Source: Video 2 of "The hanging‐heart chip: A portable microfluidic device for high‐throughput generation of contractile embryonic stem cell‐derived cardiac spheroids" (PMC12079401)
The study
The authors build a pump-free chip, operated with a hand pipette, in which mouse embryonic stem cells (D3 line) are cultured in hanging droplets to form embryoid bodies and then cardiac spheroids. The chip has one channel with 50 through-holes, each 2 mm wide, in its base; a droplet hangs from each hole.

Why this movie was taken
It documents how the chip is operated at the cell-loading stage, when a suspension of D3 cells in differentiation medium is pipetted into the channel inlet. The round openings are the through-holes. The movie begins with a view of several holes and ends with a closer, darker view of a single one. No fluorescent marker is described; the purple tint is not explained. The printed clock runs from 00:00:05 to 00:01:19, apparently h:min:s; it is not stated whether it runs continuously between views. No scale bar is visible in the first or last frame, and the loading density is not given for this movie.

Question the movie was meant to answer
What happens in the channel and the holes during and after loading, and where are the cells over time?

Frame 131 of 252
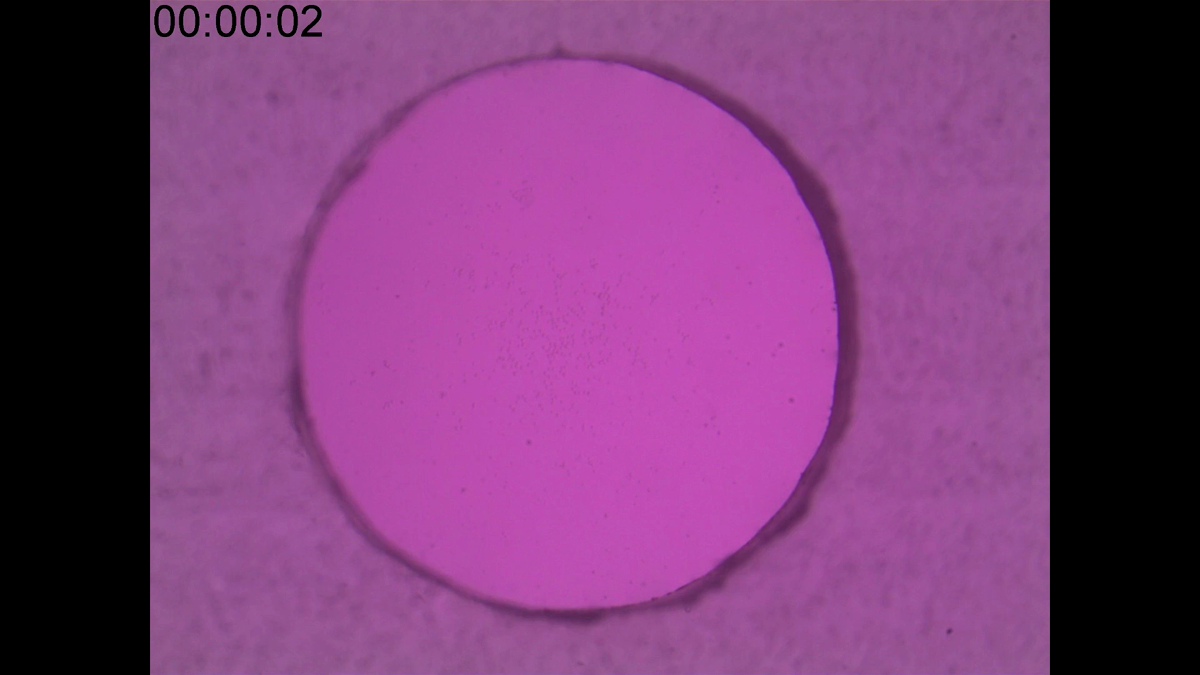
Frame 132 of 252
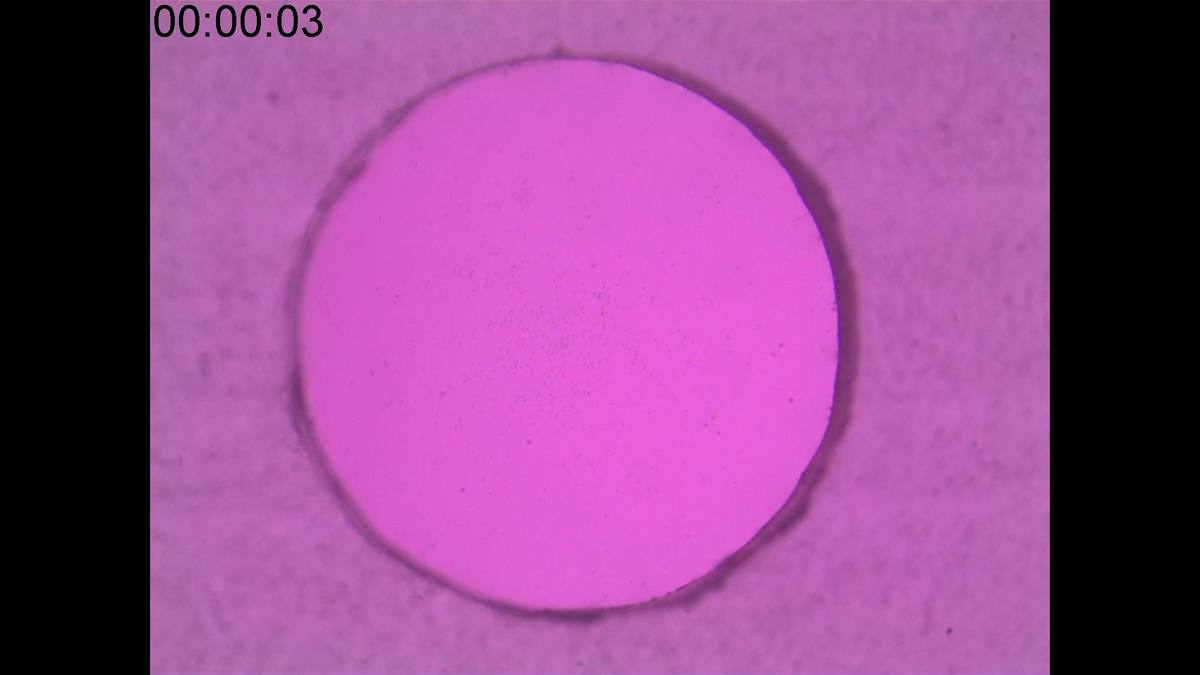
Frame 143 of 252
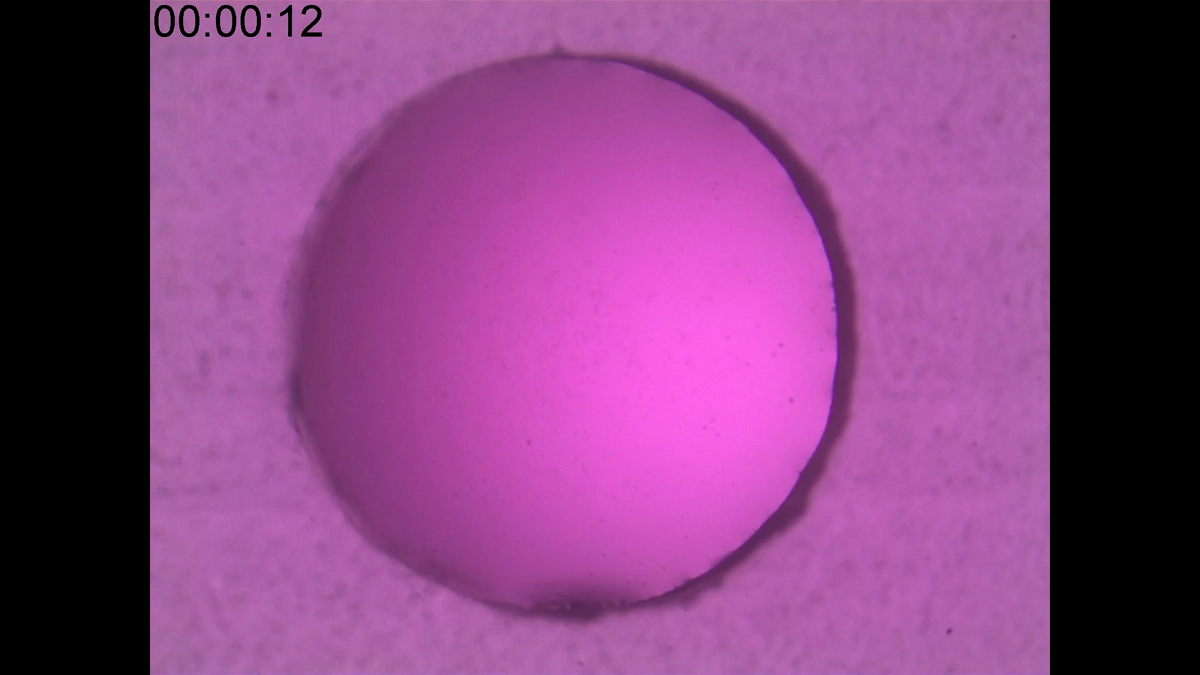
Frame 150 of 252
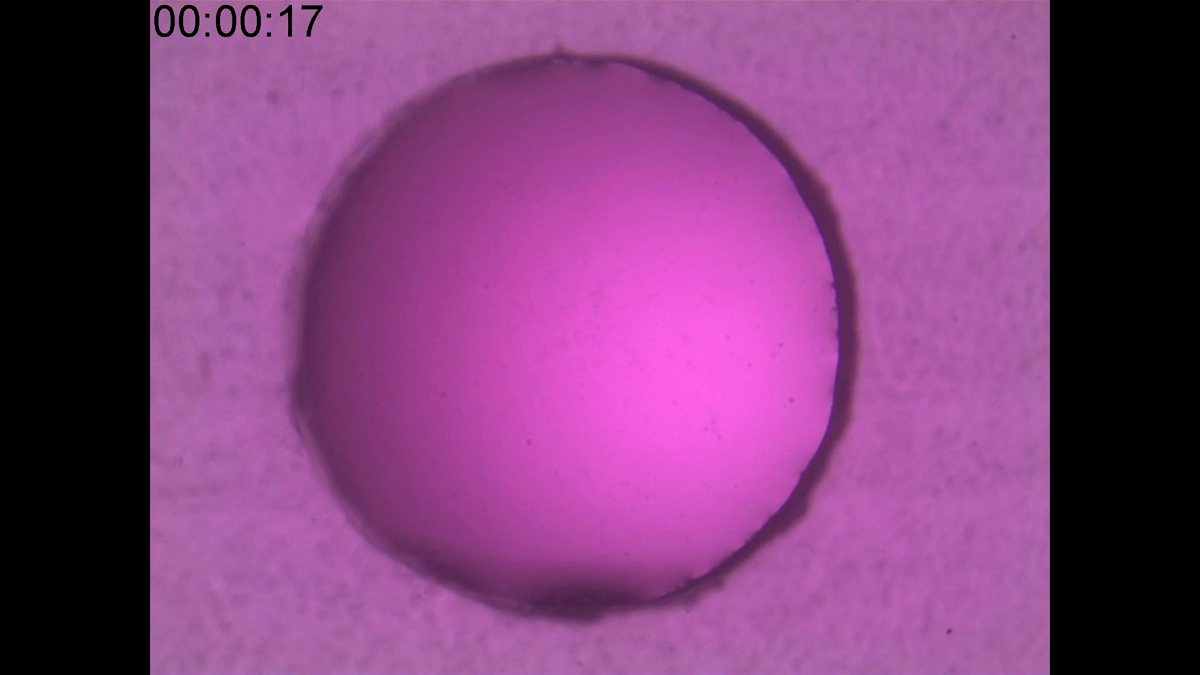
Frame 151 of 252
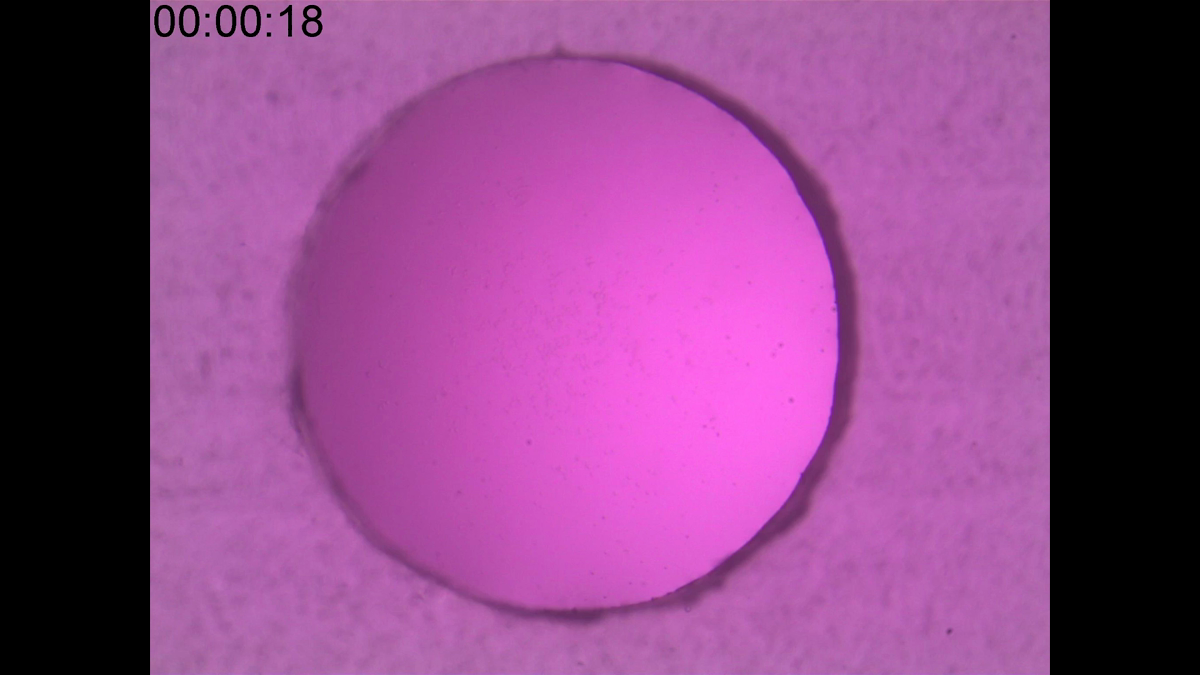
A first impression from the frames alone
Cells return almost to their own places after each bulge, as if the interface were a reversibly stretched sheet. Seen: the scatter spreads by a few percent and blurs in each pulse, then reappears with a similar pattern in flat phases (compare frames 132, 158, 181, 198, 221). The notes measured about four in five specks returning within 7 µm. Sinking at a few µm per second is too slow to rebuild it. Established: slow viscous flow is largely reversible, and serum or albumin can form a viscoelastic film at an air-liquid surface. Inference: either reversible flow inside a sheltered droplet or a protein skin carrying the cells explains the return. The skin would be the new possibility, because it would also change sliding friction and wash resistance.

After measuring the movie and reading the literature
Cells on one hanging drop survive washing unshuffled
In one hanging drop, most of the loose stem cells that could be followed on its lower surface came back to within a few micrometres of their old places after each of four wash pulses made the drop bulge and flatten.

The cause of the return is untested: no movie varies serum, surfactant, particles or pulse speed. The return itself is real, in one droplet.

After loading, mouse embryonic stem cells lie as a loose scatter on or near the lower air-liquid surface of a hanging drop. Each wash pulse makes the drop bulge for several seconds and flatten; four full cycles are shown. Across successive flat phases, 83-89% of 243-277 central detections reappear within 7 µm, against 10-13% by chance; with stricter detection the figure falls to 44-84%, still far above chance. Of 240 cells, 194 were linked to the last flat phase, with a median scatter of 3.4 µm after an affine fit and 93.7% of neighbour links kept. Lost cells may have moved further. One-pulse scatter, 1.4 µm, is no larger than that of immobile specks, so it is an upper limit. In the bulge the pattern spreads by 3-5% on 19-37 tracked cells before focus is lost, and retraces. A weaker match to the earlier bulged state suggests about 10%.

The reader offered reversible flow or a protein skin. The movie cannot choose. A pulse-free minute of settling changes neighbour pairs about as much as a minute of washing, so pulses add little, which ordinary reversible flow explains. But time and pulse number rise together, settling links are partly chance, and apparent diffusion is too near the noise floor to exclude a skin.

Hints of a skin are indirect. During settling the pattern contracts more slowly than a simple sinking estimate of about 15% per minute, but my three methods range from 0.1 to 4.7% per step of about a minute. In video 3, 4 of 4 drops take one to two hours to gather. In video 10, 6 of 6 older embryoid bodies stay where they are through two bulges and return within about 10 µm; they may be anchored by outgrowth, and a shared shift from oblique viewing hides small sliding.

The source paper reports retention on washing and embryoid bodies unaffected by gentle medium change; I read no cell-level return there. Earlier chips treat retention and exchange, and pendant-drop work with beads and whey protein is the nearest physics. What remains new is a measured single-cell return in one drop, an expected physical behaviour. Beads with and without serum, at several pulse speeds, would decide the mechanism.

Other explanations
1. Serum-protein skin carrying or braking the cells: about 25-30%. FOR: 15% serum in the medium. Settling contraction is slower than about 15% per minute expected for free sliding at 3 µm/s (assumed cell size, density, curvature). In video 3, 4 of 4 drops take 1-2 h to approach their spread plateau, sampled every 30 min. Video 10 embryoid bodies lie off-centre by eye (four of six clearly right, one left, one at the frame edge not judged) and none rolls to the bottom in a bulge. AGAINST: the settling rate itself is uncertain, as three methods disagree: 0.1-0.3%, 0.9% and 1.9-4.7% per step of about a minute. Near-surface drag or crowding could slow cells several-fold, and embryoid bodies may be anchored by outgrowth. All six shift the same way (1-2 px left) in the bulge, most simply oblique viewing, so small sliding cannot be separated. No recoil was measured.
2. Cells suspended in still fluid above the surface: about 5-10%. They spread with the bulge, but contact with the surface was not imaged.
3. Optics or static dirt: below 5% for the return (lid specks neither blur nor follow the spread). Part of the apparent spread and the 4-8 px common leftward shift in the bulge may be optical.
4. Resettling between pulses: below 2%, since linked cells keep their neighbours over seconds.

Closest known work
PMC12079401 (source, opened in passages): nearest; the same experiment, retention after wash and embryoid bodies unaffected by gentle medium change. What is left as new is only the measured single-cell return and neighbour retention in one drop.
PMC9404539 (opened in passages): nearest physics; glass beads settle in oscillated pendant drops, whey protein film is a viscoelastic solid, and beads hardly change the oscillation response. No cells, and no bead positions followed in the passages read.
PMC6272923 (opened in passages): earlier embryoid-body hanging-drop chip with medium exchange, cells centring by drop concavity; no tracking through bulges in the passages read.
PMC7352343 (opened in passages): hanging-drop chip designed against cells being washed away; no position return in the passages read.
PMC10137346 (search opening only): bovine serum albumin at the air-water interface.
Reversibility of slow viscous flow: established knowledge, not looked up.

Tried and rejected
Net contraction per pulse as a test for a skin: too weak, since at 2% per minute about 36 s of bulge would give only about 1%; measured -0.01 to +0.6%. Diffusion as a test against a skin: too close to the static-speck floor. Window correlation in settling may lock to fixed specks; linked cells favour small movement; the point-pattern fit may mislink in the first, larger steps. All three are reported. The first embryoid-body finder locked to shadows in some holes and was replaced by template tracking. The first video 3 spread script failed and was rerun.

